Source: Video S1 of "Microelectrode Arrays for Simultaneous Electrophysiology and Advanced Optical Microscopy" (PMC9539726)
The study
The authors make microelectrode arrays on thin glass from a film of the conducting polymer PEDOT:PSS, intended for both electrical recording and optical microscopy, and test them with primary cortical neurons from postnatal day 1 rats.

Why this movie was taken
It is the live calcium imaging test of the arrays. Cultured neurons are loaded with the dye Fluo-4 AM (shown in grey, brighter when intracellular calcium rises) and imaged on an inverted widefield fluorescence microscope with a 40x air objective. No stimulus is described. The array has PEDOT:PSS electrodes and interconnects, covered by a parylene C insulating layer that is open at circular recording sites 30 µm across. Single panel. Acquisition was at 50 frames per second for 40–60 s; the frames are labelled "Speed: 10x". No clock or scale bar is printed, so the real time per movie frame is unsure.

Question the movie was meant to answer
Can calcium signals be followed in neurons on these arrays, and how does the fluorescence of cells and their processes behave over time?

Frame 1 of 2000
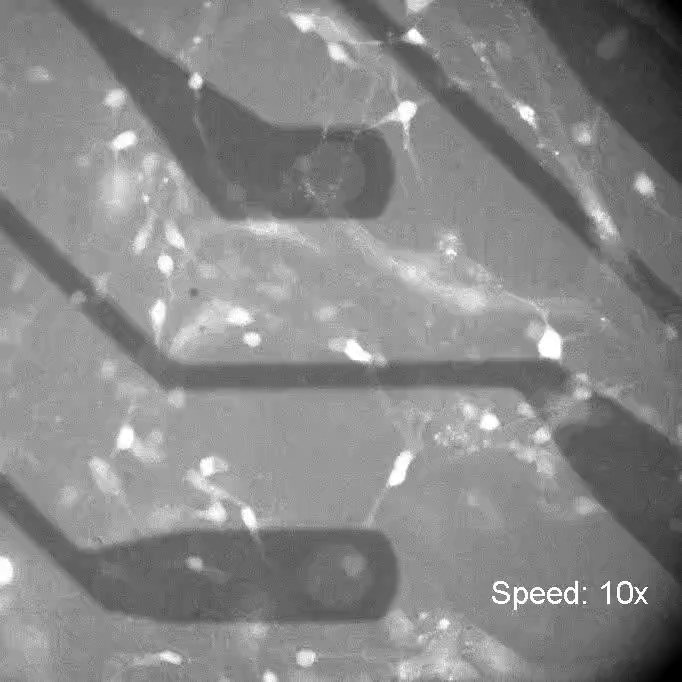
Cortical neurons from newborn rats have formed a sparse network on the array, and Fluo-4 in their cytoplasm will report how their calcium changes without any described stimulus. Compact, bright cell bodies send out thin processes, some crossing the interconnects. The broad, dimmer, flattened shapes are probably glia, which such cultures usually contain, and the granular clusters may be dying cells or debris.

In cultured cortical neurons generally, action potentials open voltage-gated calcium channels, and synaptic input through NMDA receptors adds more calcium. Pumps and exchangers then clear it more slowly, so a brief burst of spikes leaves a longer fluorescence transient. Synaptic coupling often makes many neurons burst together, whereas astrocytes typically produce slower calcium waves.

At the start, the somata differ widely in brightness; the brightest include a neuron beside an interconnect that extends a long, curved process. One frame cannot separate high calcium from heavy dye loading, cell thickness or poor health, so it does not show who is firing. A rounded cell body lies within one circular recording site and fine processes or granules at another, though the PEDOT:PSS film probably dims signals seen through it. Transient rises above each cell's own baseline will be the evidence of activity.

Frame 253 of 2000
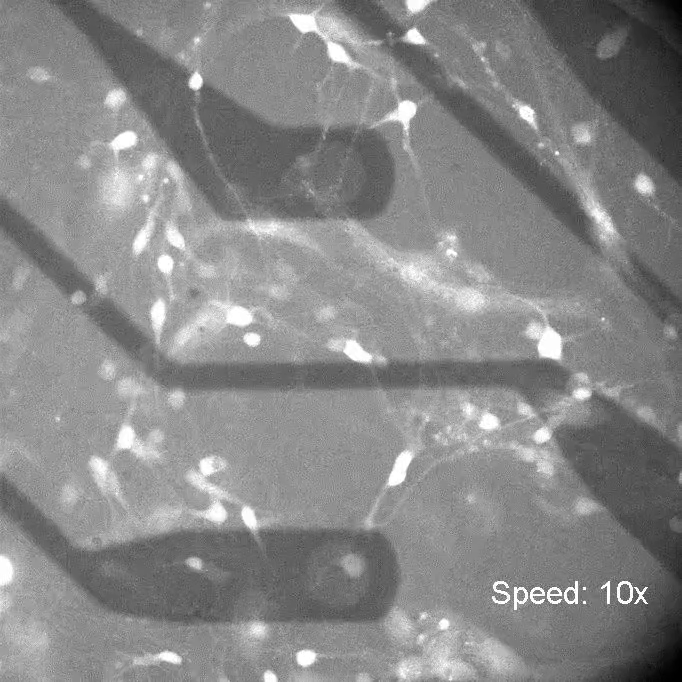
Part of the network fires a shared calcium burst at about frame 89. A teardrop-shaped soma on the broad lead away from the electrodes, a soma at the field edge beyond the upper electrode, and a pair below the lower electrode raise their Fluo-4 signal almost together, though the outermost are nearly 300 µm apart, taking the recording site as 30 µm. At one acquired frame per movie frame, the steps fall within about 0.4 s. Calcium entering through voltage-gated channels and NMDA receptors during synaptically coupled spiking fits such fast, distant, simultaneous rises far better than a spreading wave.

More cells join around that moment: other upper neurons, the process crossing the upper electrode, the descending neurite of the neuron beside it and, more slowly, the soma in the lower recording site. A curved process right of the lower electrode and the soma at the interconnect bend where it ends rise together about half a second later, so they probably belong to one neuron. Near frame 210 a spindle-shaped neuron and a pale soma beside the large bright one rise without the burst group. The brightest somata are saturated, the broad, probably glial shapes change little, and compression smoothed the earliest frames.

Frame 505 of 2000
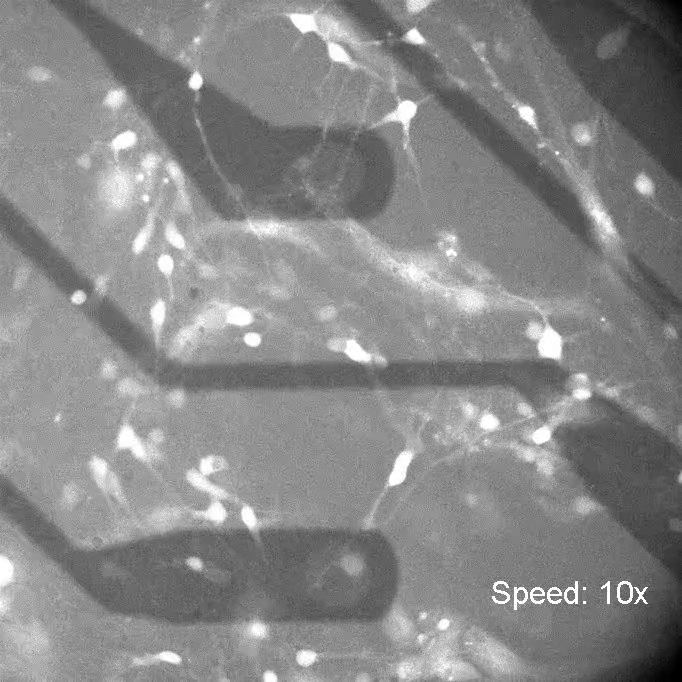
The burst cells clear their calcium while other neurons signal on their own. The teardrop soma on the broad lead declines slowly and the soma at the field edge falls from about frame 300, as expected when membrane pumps, sodium–calcium exchange and ER uptake outpace entry after spiking. The curved process right of the lower electrode fades too, but gradually: its contrast drops by about 40% between frames 150 and 379, some 4.6 s at one acquired frame per movie frame. It then starts to rise again after about frame 470, together with the soma at its far end, so a new transient is beginning as the interval closes.

Other rises are local and separate in time. A soma in the cell cluster brightens near frame 349, a neuron upper left of the lower electrode and a soma below that electrode near 385, and the rounded cell on the left interconnect climbs in steps from about 265. The same culture therefore carries both a coordinated group and cells with their own timing. The broad, probably glial shapes show no abrupt change.

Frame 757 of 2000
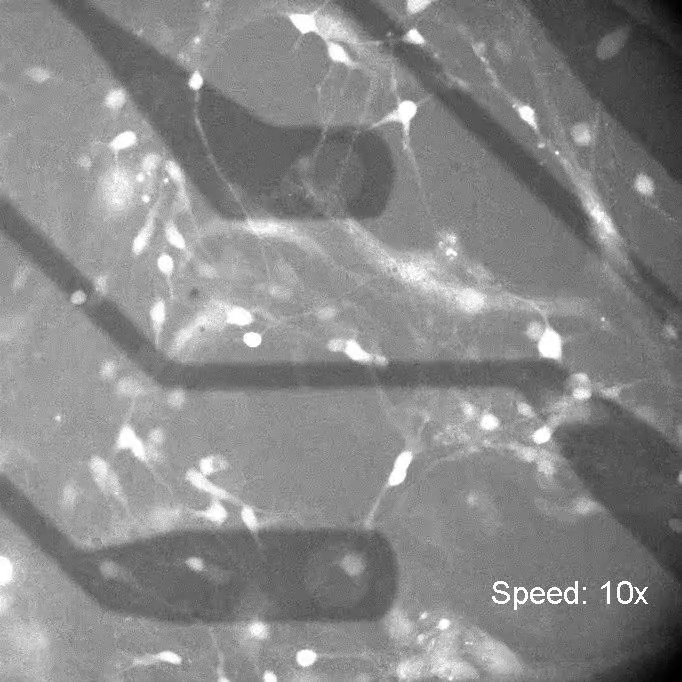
The same cells fire a second shared burst near frame 509, about 8.4 s after the first at one acquired frame per movie frame. The teardrop soma, the field-edge soma and the pair below the lower electrode rise again within about 0.3 s, and the neurites between and beyond that pair light up with them, as does the descending neurite beside the upper electrode. Repetition in the same distant cells and their branches makes dye loading, focus or compression poor explanations and supports a synaptically coupled subnetwork. The larger cell of the pair loses half its rise in about 1 s, consistent with extrusion and ER uptake after a brief volley.

The curved process and its soma were already rising just before the burst; they peak near 547 and fade by about 631. The rounded cell on the left interconnect peaks near 541 and then dims. Two other cells keep separate timing: a soma on the lead of the lower electrode brightens near 617 with a process running off below it, and the soma inside the recording site, which had been declining, begins a smaller rise near 685. Activity is therefore partly shared and partly local. The broad, probably glial shapes show no clear wave.

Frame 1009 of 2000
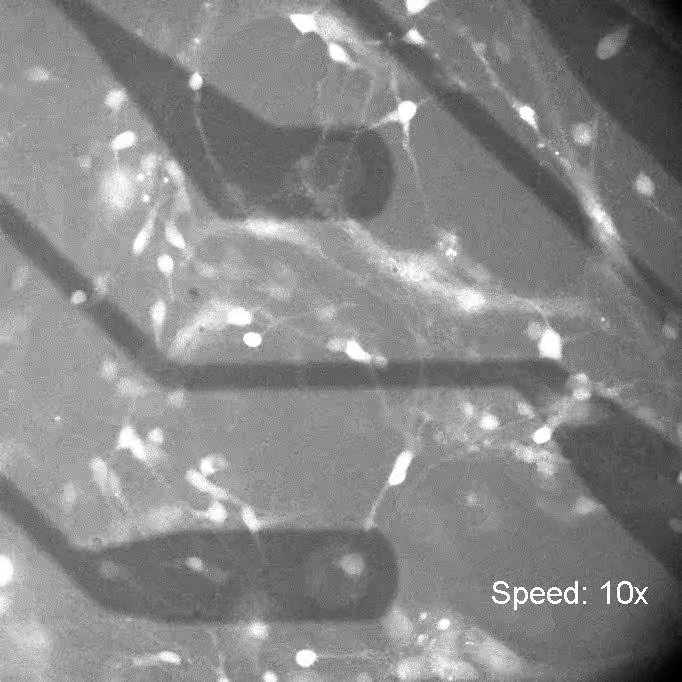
The burst group fires a third time near frame 887, so the network is not quiet. The teardrop soma on the broad lead, the field-edge soma and the larger cell below the lower electrode rise together, about 7.5 s after the previous burst at one acquired frame per movie frame. The teardrop soma gains more signal than before, while the larger cell below the electrode gains less and the curved process right of the lower electrode joins only weakly, if at all. Recruitment therefore differs between bursts, probably through synaptic depression, inhibition or how recently each cell fired.

Around this, single cells signal at their own times: the rounded cell on the left interconnect near frames 817 and 949, a spindle-shaped neuron left of the upper electrode near 913, and two somata just above the lower electrode near 940–950. The soma inside the lower recording site reaches its peak around 850–930 and then eases down, while the soma on that electrode's lead keeps declining since its earlier transient, as expected during calcium clearance. Saturation hides changes in the brightest somata, and the broad, probably glial shapes show no travelling wave.

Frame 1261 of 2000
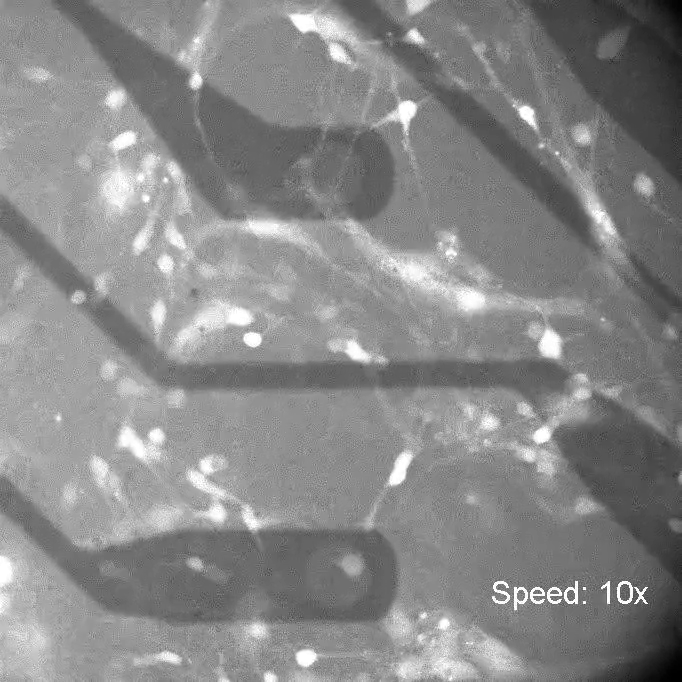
The burst group recovers between bursts: the teardrop soma on the broad lead and the soma at the field edge fall almost to their earlier baseline by frame 1261, as pumps and exchangers return calcium to rest. No shared burst occurs, but separate neurons still signal. A soma in the cell cluster rises near frame 1009, the rounded cell on the left interconnect near 1189, and two somata just above the lower electrode near 1225 and 1261, each for the second time. Repeated rises spaced by several seconds fit intermittent firing in neurons that are not locked to the burst group.

A slower event begins beyond the upper electrode, where a broad, blurred strand next to the soma on its lead brightens from about frame 1050 to 1250. A rise lasting some 4 s, at one acquired frame per movie frame, resembles glial calcium release from the ER through IP3 receptors more than a spike volley, though its cell type is not marked. The flattened cell in the interconnect bend also continues a very gradual climb. Meanwhile the spindle-shaped and rounded neurons left of the upper electrode dim without a sharp transient. Falling calcium, bleaching or a small focus shift toward flatter cells could all contribute to these slow, opposite trends.

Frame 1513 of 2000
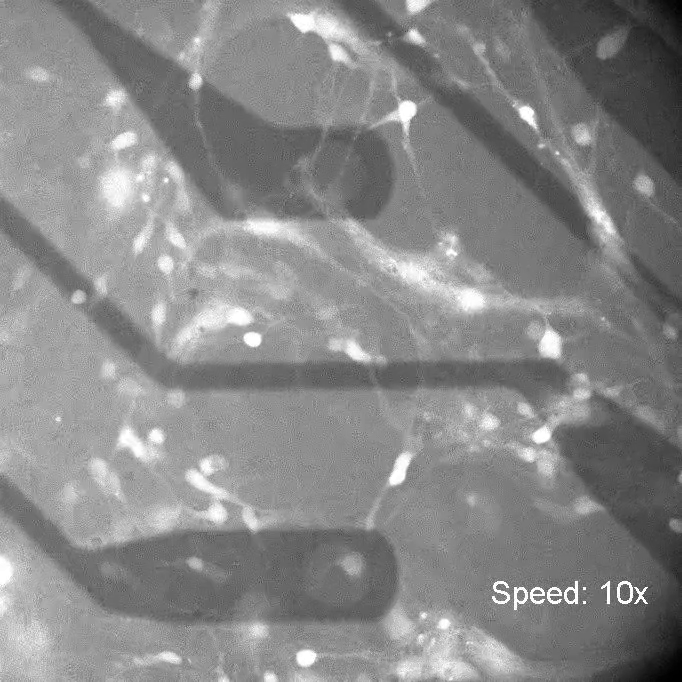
The subnetwork fires a fourth shared burst near frame 1289, about 8 s after the third at one acquired frame per movie frame. The teardrop soma on the broad lead gives its largest transient so far, rising by about half above its raw baseline, while the field-edge soma, the larger cell below the lower electrode and the descending neurite beside the upper electrode rise with it. The teardrop soma then takes about 3 s to lose half the gain and the cell below the electrode about 1 s, so calcium load or clearance differs between cells. That soma lies on the PEDOT:PSS lead, so neuronal transients can be followed through the film.

Other signals stay local: a cluster soma rises again near 1320 and the rounded cell on the left interconnect near 1465. A pale, flat cell below the upper electrode brightens near 1490 and stays brighter to the end of the interval, which could be a glial rise. The soma in the lower recording site dips and then partly recovers, with no lasting fall. Many fine neurites look clearer without their somata rising, so better focus or less compression smoothing explains that as well as calcium. The spindle-shaped neurons stay dim.

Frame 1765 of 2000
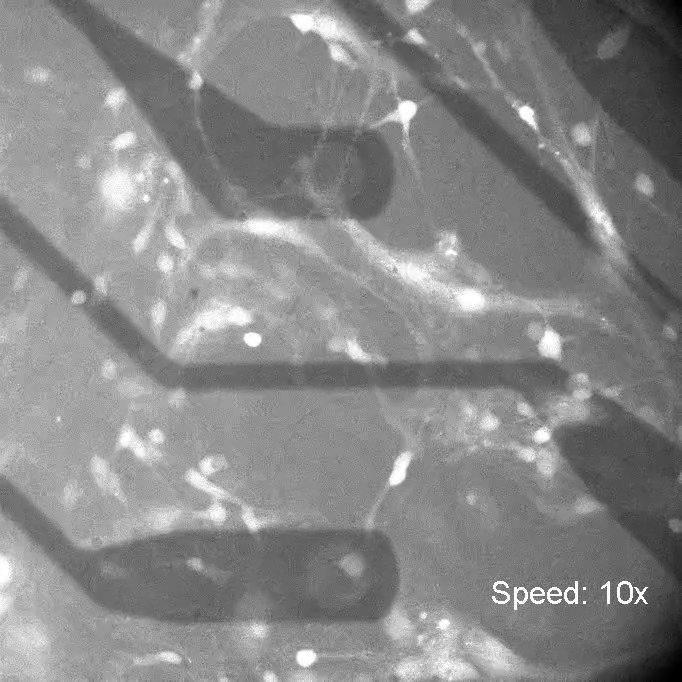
The burst group pauses: the teardrop soma on the broad lead and the field-edge soma return to their pre-burst level and no shared rise follows. More than 9 s have passed since the last burst at one acquired frame per movie frame, longer than any earlier gap, so the rhythm is not strictly regular. Depressed synapses, stronger inhibition or weaker drive could lengthen the silence, but the movie reports none of these.

The rest of the culture is not silent. A cluster soma rises near frame 1621, a spindle-shaped neuron left of the upper electrode near 1635, the rounded cell on the left interconnect near 1693 and a soma at the edge of the lower electrode near 1705. Their separate times show that individual neurons can signal without triggering the group. Pale, flat cells below the upper electrode also rise modestly after about 1650.

The soma in the lower recording site settles slightly lower, and several rounded neurons keep dimming, which bleaching or dye leakage would explain as well as falling calcium. The flattened, probably glial cell in the interconnect bend keeps brightening gradually, without a visible wave into its neighbours. Slow calcium entry or release is possible, and so is a drift in focus toward flat cells.

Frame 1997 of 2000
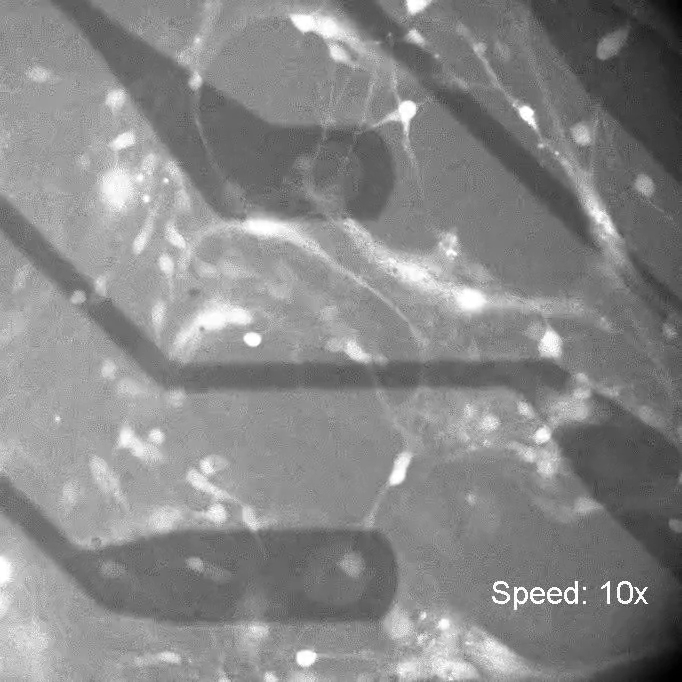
The subnetwork fires a fifth shared burst near frame 1877, ending a gap of nearly 12 s at one acquired frame per movie frame. The teardrop soma on the broad lead, the field-edge soma and the larger cell below the lower electrode rise together again.

Within about 0.3 s of this burst, the elongated cell just below the upper electrode starts a calcium wave in the middle of its long process. The signal appears there at about frames 1881–1889 and spreads both toward the soma and toward the interconnect at roughly 15–20 µm/s, weakening as it goes, while the starting point passes its peak near 1930. Its soma is mostly unsaturated, yet it gains little and late. Spike-driven entry would normally lift a neuron's process almost at once, so a glial cell releasing ER calcium through IP3 receptors fits better; waves between cultured astrocytes travel at about 9–23 µm/s [PMC5640625]. Glutamate from the burst could have triggered it, but this is one coincidence and the four earlier bursts had no such follower.

No wave enters neighbouring cells. The soma on the lower electrode's lead and a soma above that electrode rise near 1937, on their own timing. The movie ends before these signals clear.

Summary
Cultured rat cortical neurons carry two kinds of calcium activity. A small, distributed group bursts together five times, near frames 89, 509, 887, 1289 and 1877. At one acquired frame per movie frame (40 s in total, within the stated 40–60 s), these fall at about 1.8, 10, 18, 26 and 38 s. The group includes a teardrop soma on the broad lead, a soma at the field edge beyond the upper electrode and cells below the lower electrode, up to about 300 µm apart. Their rises take a fraction of a second; half-decay takes about 1 s in one cell and 3 s in another. Networks of cultured cortical neurons generally show such synchronized bursts after about three weeks [PMC5567348]; synaptic coupling is the likely link here. Many other neurons signal at their own times between bursts. The first two bursts recruit more visible cells and neurites, including the curved process right of the lower electrode, than the last three. Slower changes overlie this: flattened, probably glial cells brighten gradually while many rounded neurons dim. Just after the fifth burst, an elongated cell below the upper electrode starts a calcium wave midway along its process, spreading both ways at roughly 15–20 µm/s, which suggests a glial cell.

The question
Yes. Calcium signals can be followed in somata and neurites on these arrays, including through PEDOT:PSS: the teardrop soma on the broad lead gives five clear transients, and its raw signal rises by about half at frame 1289. Fluorescence over time combines shared bursts at irregular intervals of about 7.5–12 s, independent transients in single neurons, slower probable glial signals, and drift. The field does not shift measurably, and unrelated cells do not step up with the burst group, so movement or a lamp flicker cannot explain the transients. Saturation hides changes in the brightest somata, compression limits the finest branches, and focus or bleaching may cause some of the slow drift. Without electrical traces or blockers, spikes are inferred from the speed and synchrony of the rises.

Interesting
1. The burst group keeps its order: the teardrop soma reaches half its rise about 0.16–0.24 s after the field-edge soma in all five bursts. It may be a follower in a repeating activation sequence, or simply have slower calcium kinetics. High confidence in the shared bursts, low in the cause of the lag. Test with the electrode recordings, tetrodotoxin and glutamate-receptor blockers; in cultured hippocampal neurons after a magnesium-free period, tetrodotoxin abolished synchronized Fluo-4 oscillations [PMC8167095].

2. The elongated cell's wave starts in mid-process within about 0.3 s of the fifth burst. Synaptic glutamate may have triggered glial store release, or the timing may be chance. Moderate confidence in a glial wave, low in the trigger. Test with an astrocyte marker, IP3-receptor block and longer recordings that count waves around many bursts.

3. The rounded cell on the left interconnect rises shortly after the first two bursts, then peaks at its own times, near frames 817, 949, 1189, 1465 and 1693. It could have its own pacemaking or local input and lose its coupling to the group. Moderate confidence in the change of timing, low in cause. Test with longer recordings and synaptic blockers, which should spare intrinsic firing.

